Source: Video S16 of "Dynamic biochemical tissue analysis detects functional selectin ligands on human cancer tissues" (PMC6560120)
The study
The authors perfuse microspheres coated with a molecular probe (a selectin or an antibody) over sections of human tissue in a parallel plate flow chamber at a set wall shear stress, to test for functional selectin ligands on the tissue.

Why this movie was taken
It belongs to a set covering several cancer types. The tissue is a formalin-fixed, paraffin-embedded, deparaffinized section of human lung bronchioloalveolar carcinoma, not treated with sialidase; Video S17 is the sialidase-treated counterpart. The probes are 10 µm polystyrene microspheres coated with recombinant human P-selectin-Fc, seen as dark circles. They are perfused at 500,000 probes/mL and 0.50 dyne/cm². Single greyscale panel from an inverted microscope, no fluorescent marker. The methods give 10 frames per second for quantified videos, but the frame interval of this file is not stated. No clock, scale bar or flow direction is marked.

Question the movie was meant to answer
How do P-selectin-coated probes behave on this tissue under flow, and do they interact with it, and where?

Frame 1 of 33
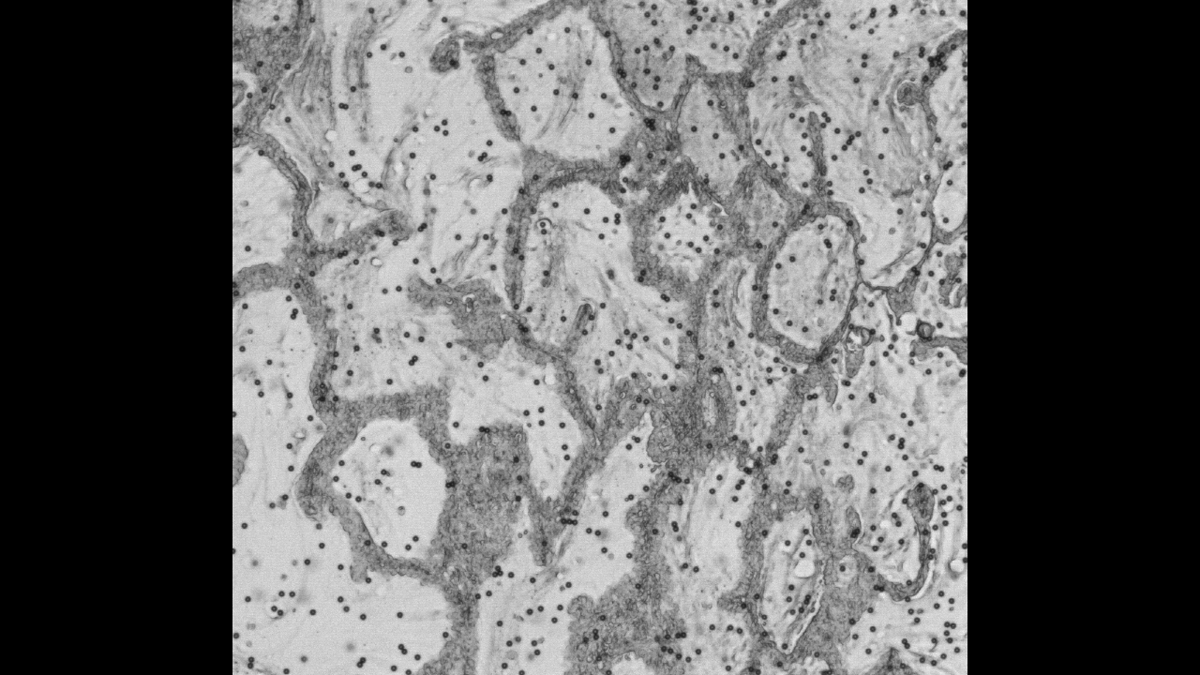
This is a dead, fixed section of lung adenocarcinoma, so nothing in it can signal or crawl; what it can still do is present surface carbohydrates. Tumour epithelium forms the darker, granular bands, which border rounded alveolus-like spaces much as bronchioloalveolar carcinoma is known to spread along existing alveolar walls. Pale, streaky material fills many of these spaces and is probably secreted mucin, though without a stain it could be other residual matrix or exudate.

In vessels, P-selectin on activated endothelium and platelets catches sialylated, fucosylated and often sulfated glycans on leukocytes, such as those on PSGL-1. Its bonds form and break quickly, so cells tether and roll under flow. Carcinoma mucins can carry similar glycans, which may help tumour cells engage platelets and endothelium. Here the geometry is inverted: P-selectin rides on the microspheres and the tissue supplies any ligand, with its sialic acids not enzymatically removed.

Probes already lie over both the epithelial bands and the streaky luminal material, singly and in small clusters. Most are sharply focused, so they are near the tissue, while a few blurred ones are probably at another depth. Proximity is not adhesion: one frame cannot separate bound or rolling probes from those drifting past. Probes that hold position or lag behind their neighbours would reveal interaction.

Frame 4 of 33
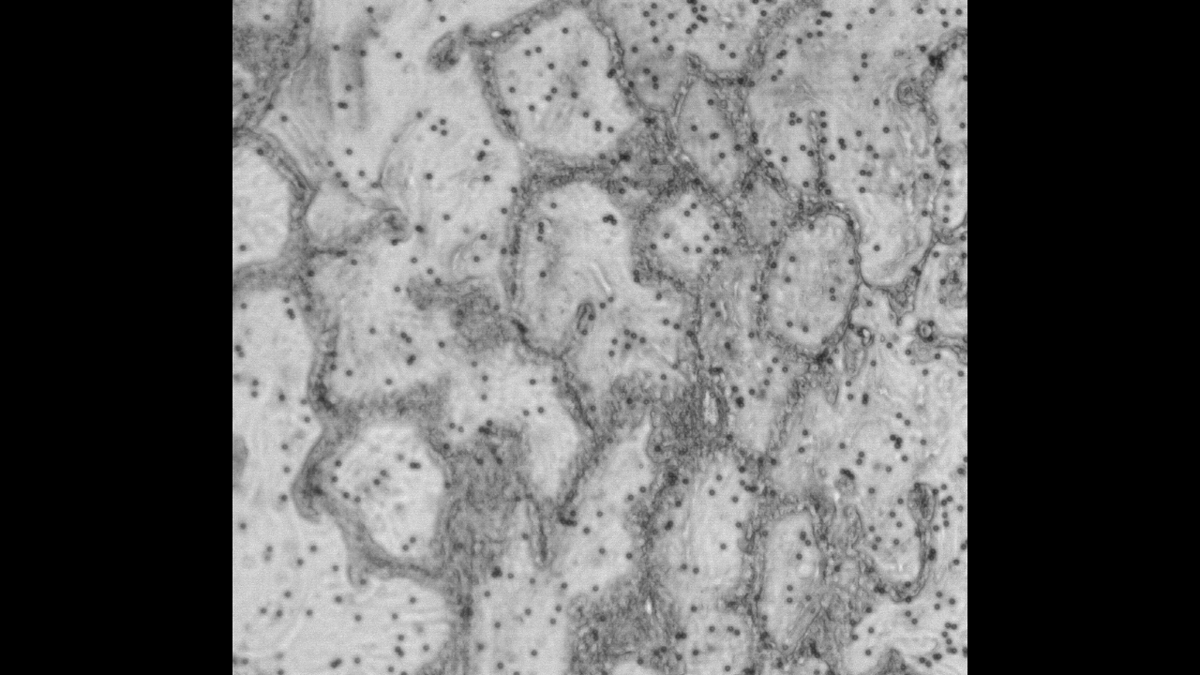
Probes now separate on the fixed tissue: some are held, some drift slowly and others are still travelling. Several keep the same place relative to the tissue through the interval, including the side-by-side pair in the rounded lumen enclosed by epithelium, a small group in streaky luminal material and a cluster at the tip of an epithelial band. In the open airspace above that tip, two probes stay put while neighbours shift and then leave, which suggests fluid is moving past held probes. Across the section, more than half of the slow probes drift about half a diameter, nearly all in the same direction.

Sustained arrest fits many P-selectin bonds sharing the drag, or bonds re-forming quickly at sites dense with sialylated, fucosylated glycans. Secreted mucin could supply such sites in the lumens. Settling, trapping on rough tissue or nonspecific sticking would look the same without a control probe. Rolling is not established, because slow sliding would give the same drift and the frame interval is unknown. The tissue appears altered only because focus drifted.

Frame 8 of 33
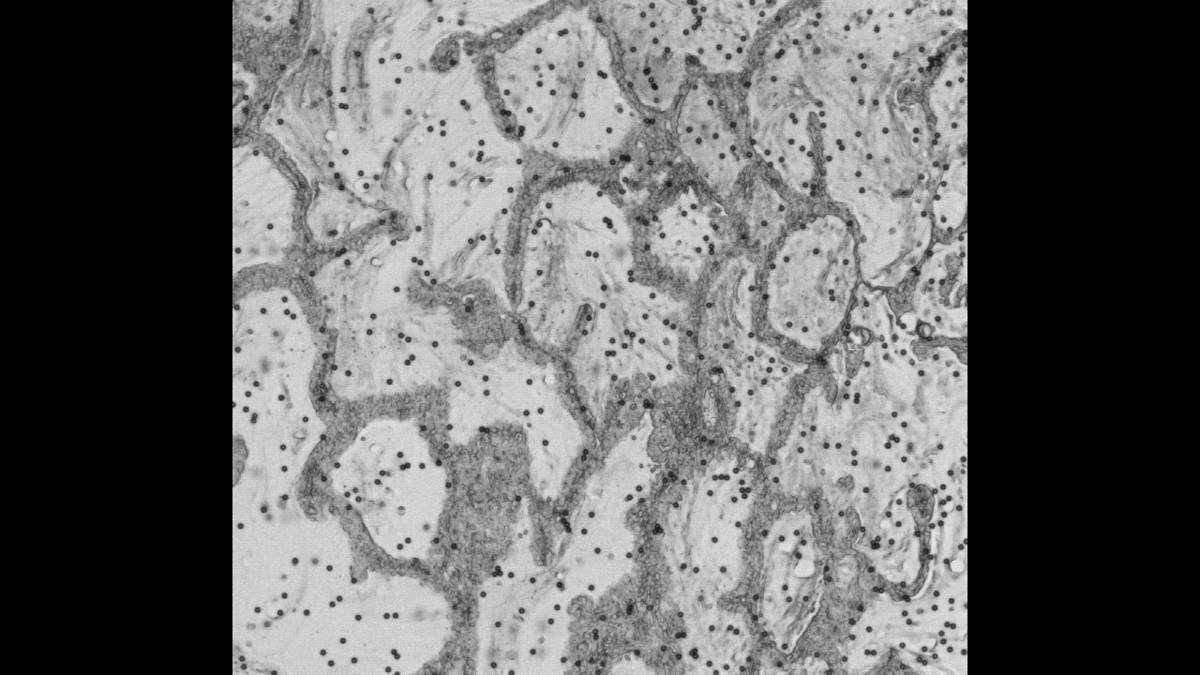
Creeping becomes easier to follow on single probes, and it could fit selectin-mediated rolling. In the rounded lumen enclosed by epithelium, the side-by-side pair still holds at first, then moves nearly two probe diameters away from the nearest wall, tilting as it goes, while neighbours beside it keep their places. A single probe in the streaky airspace above creeps the same way by about one diameter. P-selectin bonds breaking at the trailing edge and re-forming ahead would give such slow travel, and the pair's change of tilt suggests turning rather than pure sliding. Spinning of a single probe cannot be seen, so slow sliding would look alike there.

Over the large clear airspace beyond that lumen, about ten probes also hold or creep by roughly a diameter or less while others cross. Both spaces look nearly empty, yet they retain probes, perhaps on a thin mucin film, or nonspecifically. Sharper focus now puts many probes and the tissue at nearly the same depth, but prevents a fair count of new arrivals.

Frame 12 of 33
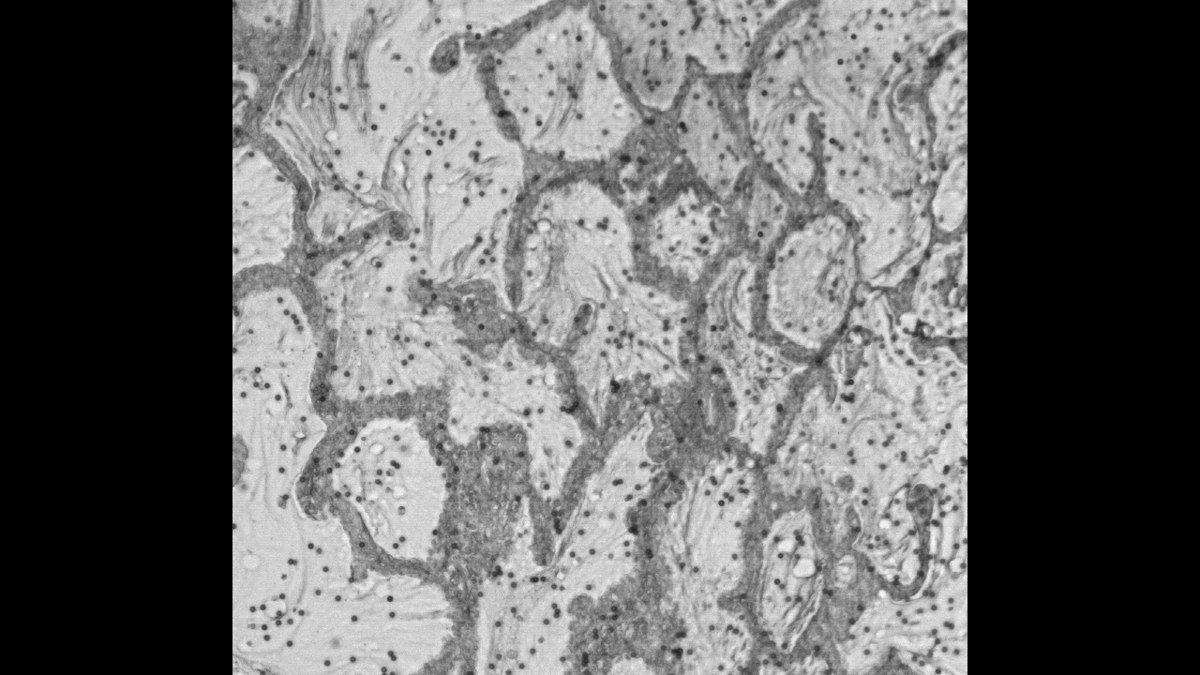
P-selectin probes are now collecting beside others already held, while the fixed tissue itself stays passive. In the streaky airspace beyond the free tip of an epithelial septum, a trio stays within about half a probe diameter of its starting place, and by the end several more probes surround it. A close pair reaches this group by moving away from the neighbouring septum at roughly three probe diameters per frame, slowing slightly as it nears. Next to the blunt epithelial tongue below, two probes shift only slightly while one neighbour leaves.

Clustering could mark a patch of ligand-rich mucin where P-selectin bonds re-form quickly. Held probes could also slow followers by disturbing the flow, or the group may be partly a chance passing.

Refocusing toward the tissue reveals faint streaks in the rounded lumen and the large clear airspace, so calling that lumen nearly empty was probably wrong. Residual matrix could hold probes there, but its sialylated ligand content remains unknown.

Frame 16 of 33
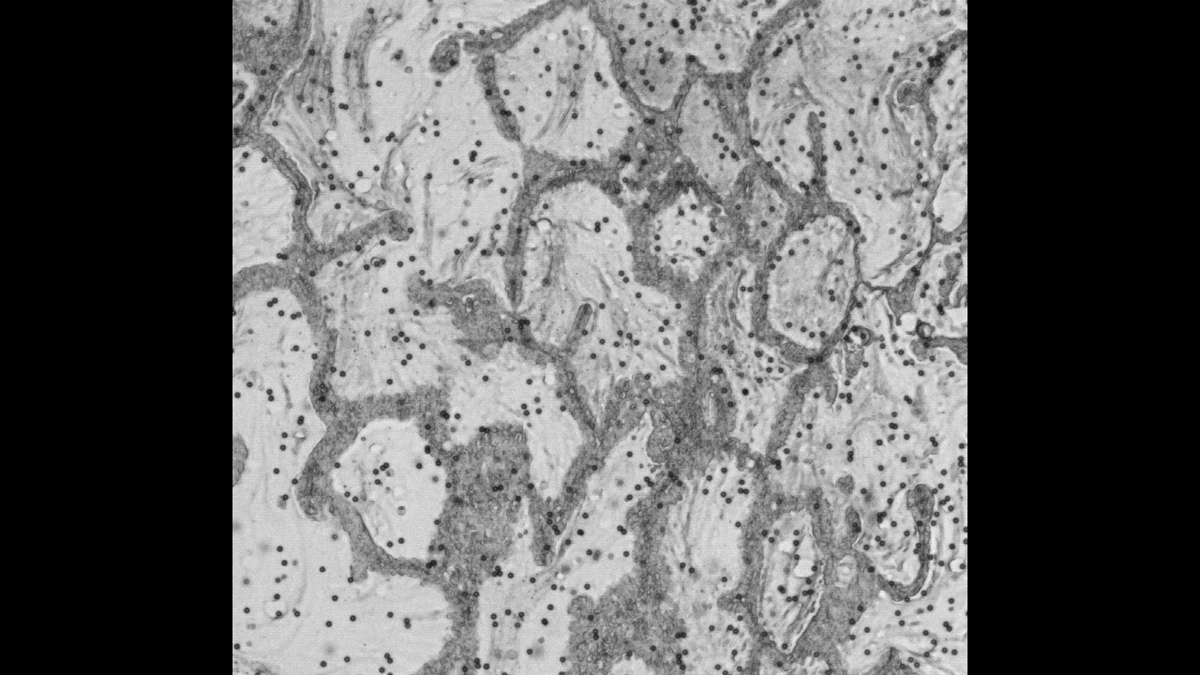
The slowest probes now stand out against a faster stream, so at least some interaction with the fixed tissue, specific or not, seems likely. In the rounded lumen, the upper pair creeps about two probe diameters over the interval, turning from side by side to upright and then oblique, while another probe near the lower wall hardly moves. In the wedge-shaped airspace next door, a small group appears to leave the septum and cross to the opposite epithelium at a steady four to five diameters per frame. Both travel the same way, which probably marks the flow direction, so the pair looks dragged downstream at about a tenth of that pace.

Short-lived P-selectin–glycan bonds could cause this slowing, and the pair's turning fits tumbling over the surface as bonds release in turn. Friction on rough residual matrix could do the same. Several probes also hold in the streaky lumen above while others join them, and a group persists near the tip of the epithelial tongue. The cluster I described earlier beyond the septal tip has thinned, so much of it was probably passing probes rather than stable accumulation.

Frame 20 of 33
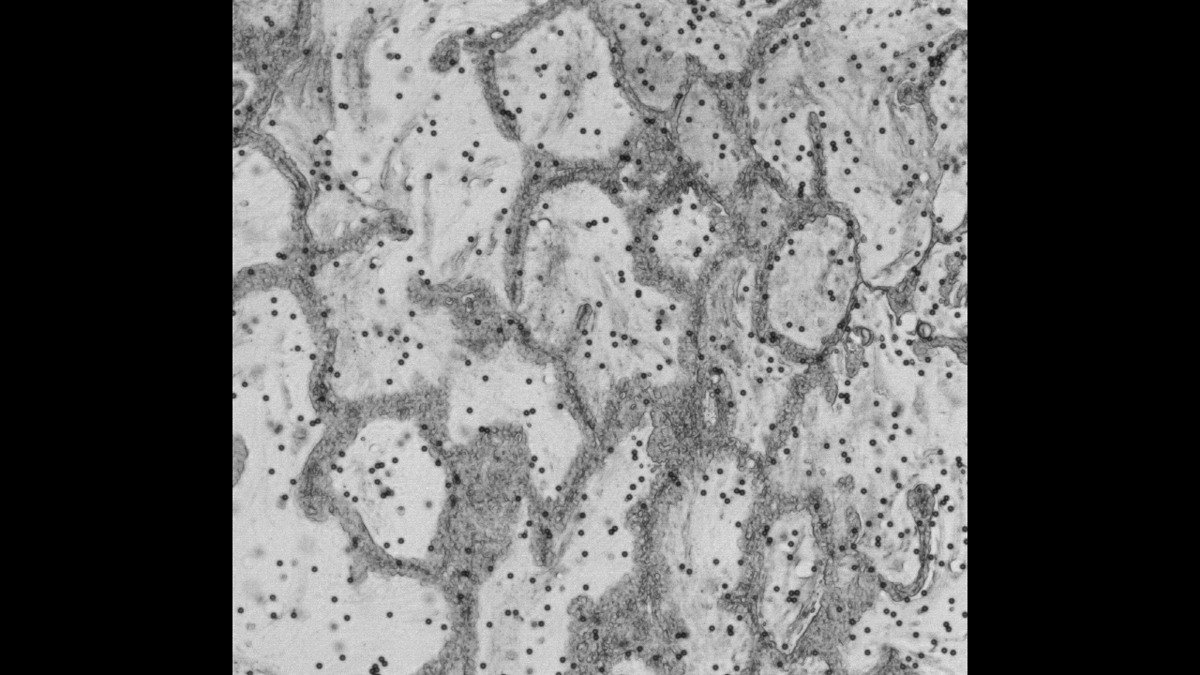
The rounded lumen now shows a range of probe speeds side by side, which strengthens the case for local braking by the fixed tissue. Two probes near the lower-side epithelium and another two deeper in the lumen stay essentially in place throughout, and the central cluster creeps by about one diameter. A close pair meanwhile crosses the same lumen at about five diameters per frame, and a single probe at nearly three.

P-selectin bonds could produce this spread if stationary probes share several bonds, creepers replace theirs slowly and the intermediate probe binds only briefly or rides in slower fluid. The creepers drift the same way as the fast probes, as expected if flow pulls them along.

Retention also occurs outside the lumen: one probe stays fixed at the tip of an epithelial spur, and two creep over streaky material nearby. Both epithelium and matrix may therefore hold probes, though selectin specificity remains untested.

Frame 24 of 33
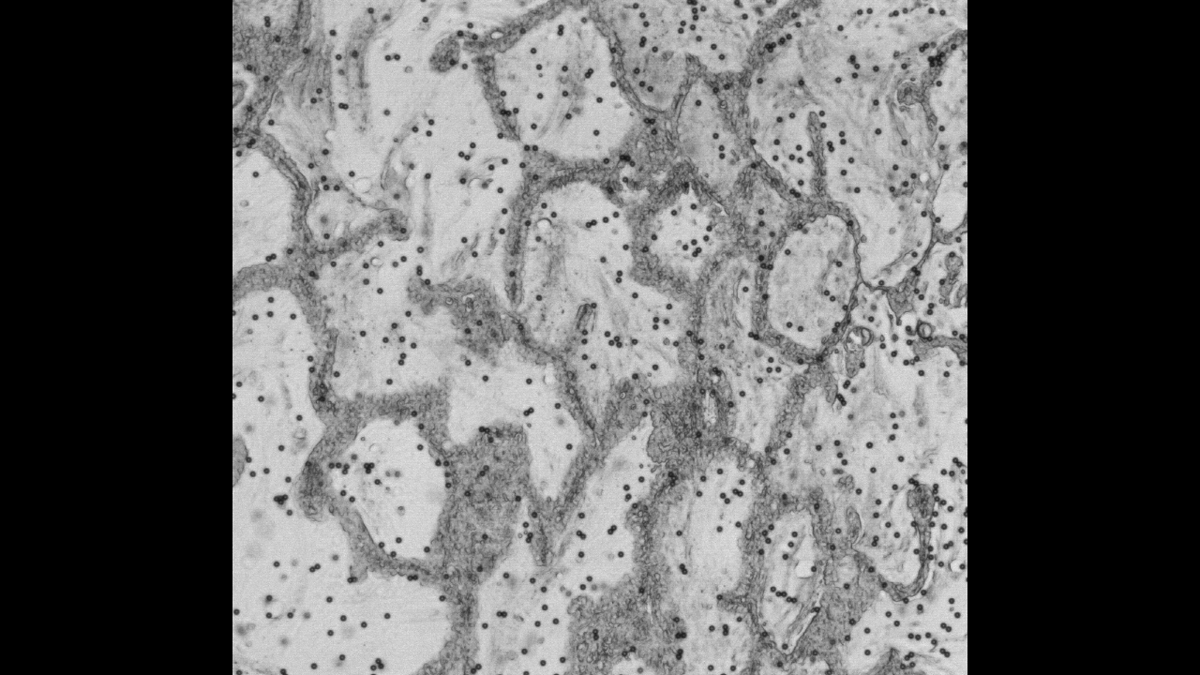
Probes are braked almost everywhere they touch, while others pass over the epithelium without slowing. In the rounded lumen, a close pair creeps about two diameters downstream, one probe beside it holds still, and others near the walls creep by one diameter or less. A compact clump instead crosses the lumen, passes over the epithelial wall and emerges beyond it at a steady five diameters or so per frame. It is probably riding above the section, or its P-selectin finds too little ligand there to form lasting bonds.

Held probes also persist in the streaky airspace above and at the blunt epithelial edge, consistent with ligand on mucin or tumour cell surfaces. Several probes also creep by only about half a diameter in the large clear airspace. Slow travel over such sparse material could reflect thin residual mucin or nonspecific drag on the substrate, so slowing alone does not map selectin ligands.

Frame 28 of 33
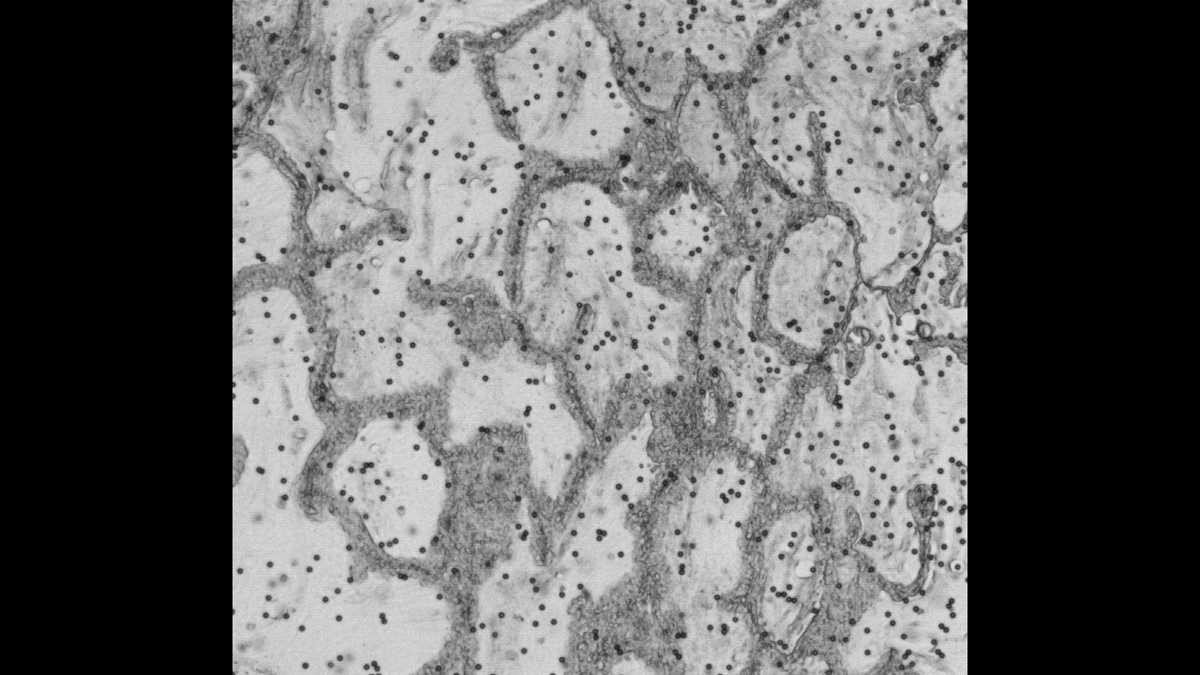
The tissue section keeps holding and slowing P-selectin probes without obvious further build-up, so interaction looks close to steady. At the frayed septal tip below the matrix-filled oval lumen, about three stacked probes stay within half a diameter of their places, while close neighbours leave after the first frame. A cluster at the edge of the solid epithelial mass also holds, as does a trio in the streaky space between septa. More than half of the slow probes creep instead, covering about three-quarters of a diameter over the interval, the way the stream runs.

At this shear stress, drag on a 10 µm sphere at a wall should be around 40 pN by estimate. A handful of P-selectin bonds could share that load: several loaded together would arrest a probe, and fewer, continually replaced, would let it creep. The frayed tip may also snag probes mechanically, so it is weaker evidence for sialylated ligand than the trio away from any edge. Neither establishes specificity.

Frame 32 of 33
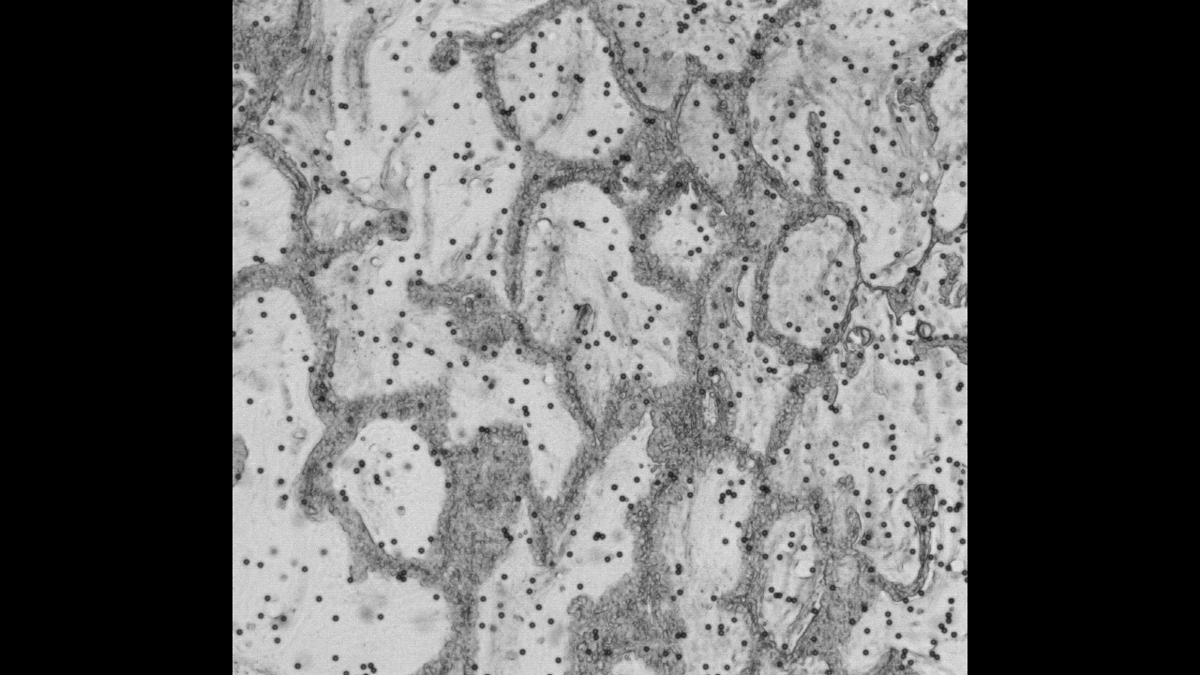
The tissue now slows and stops some probes while letting others go by, so interaction is still exchanging. In the lumen bordering the arched one, a single probe advances about one and a half diameters per frame and then almost stops, creeping less than half a diameter over the rest of the interval. In the arched lumen beside the long curved septum, a close pair creeps just over one diameter downstream in the first half, turning from upright to side by side, then slows to about half a diameter. Another probe crosses the same lumen and the septum at a steady four to five diameters per frame.

This stop-and-go motion fits P-selectin bonds breaking and re-forming, and the turning could mean one partner is held more firmly. If the fast probe is unbound, its likely near-wall speed of 100–200 µm/s would make each frame about 0.2–0.5 s, so the single probe's stop lasts around a second, which a few short-lived bonds could sustain. A small stack also stays on the epithelial junction above. Snagging remains possible; selectin specificity still needs control probes or the sialidase comparison.

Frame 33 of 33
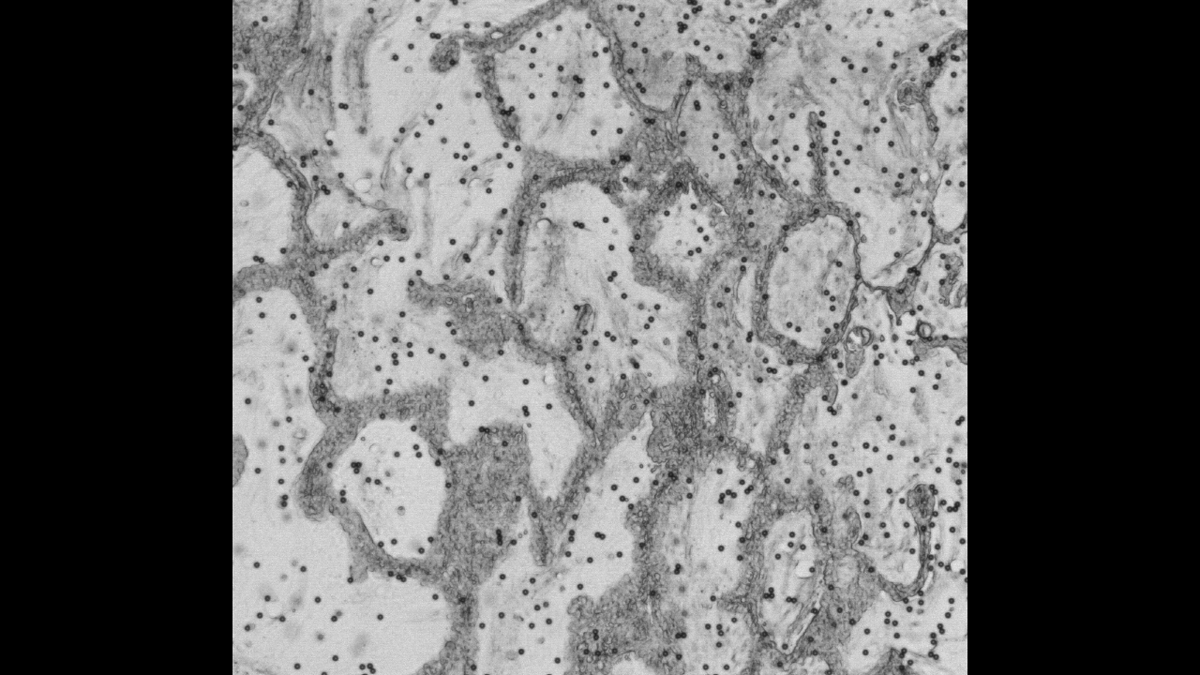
The tissue ends the movie still holding many P-selectin probes while others stream past, which fits the near-steady interaction seen earlier. In the matrix-filled airspace between the septa, a loose group including a stacked pair stays within a fraction of a diameter, and a trio near the upper septum is equally still. On the epithelial tongue's tip, a probe shifts just over one diameter while its neighbour holds. A probe in the small pocket beside the hooked septum appears to travel about four diameters.

Near streaky material above the tongue, a probe about four diameters upstream probably moves next to a held one, making a new pair. Slowed flow or fresh bonds might keep it there, but one interval cannot show capture.

Overall, probes arrest, creep or pass over both epithelium and luminal matrix. Sialylated, fucosylated glycans binding P-selectin could explain this. Control probes would test specificity, and the sialidase-treated section would test dependence on sialic acid.

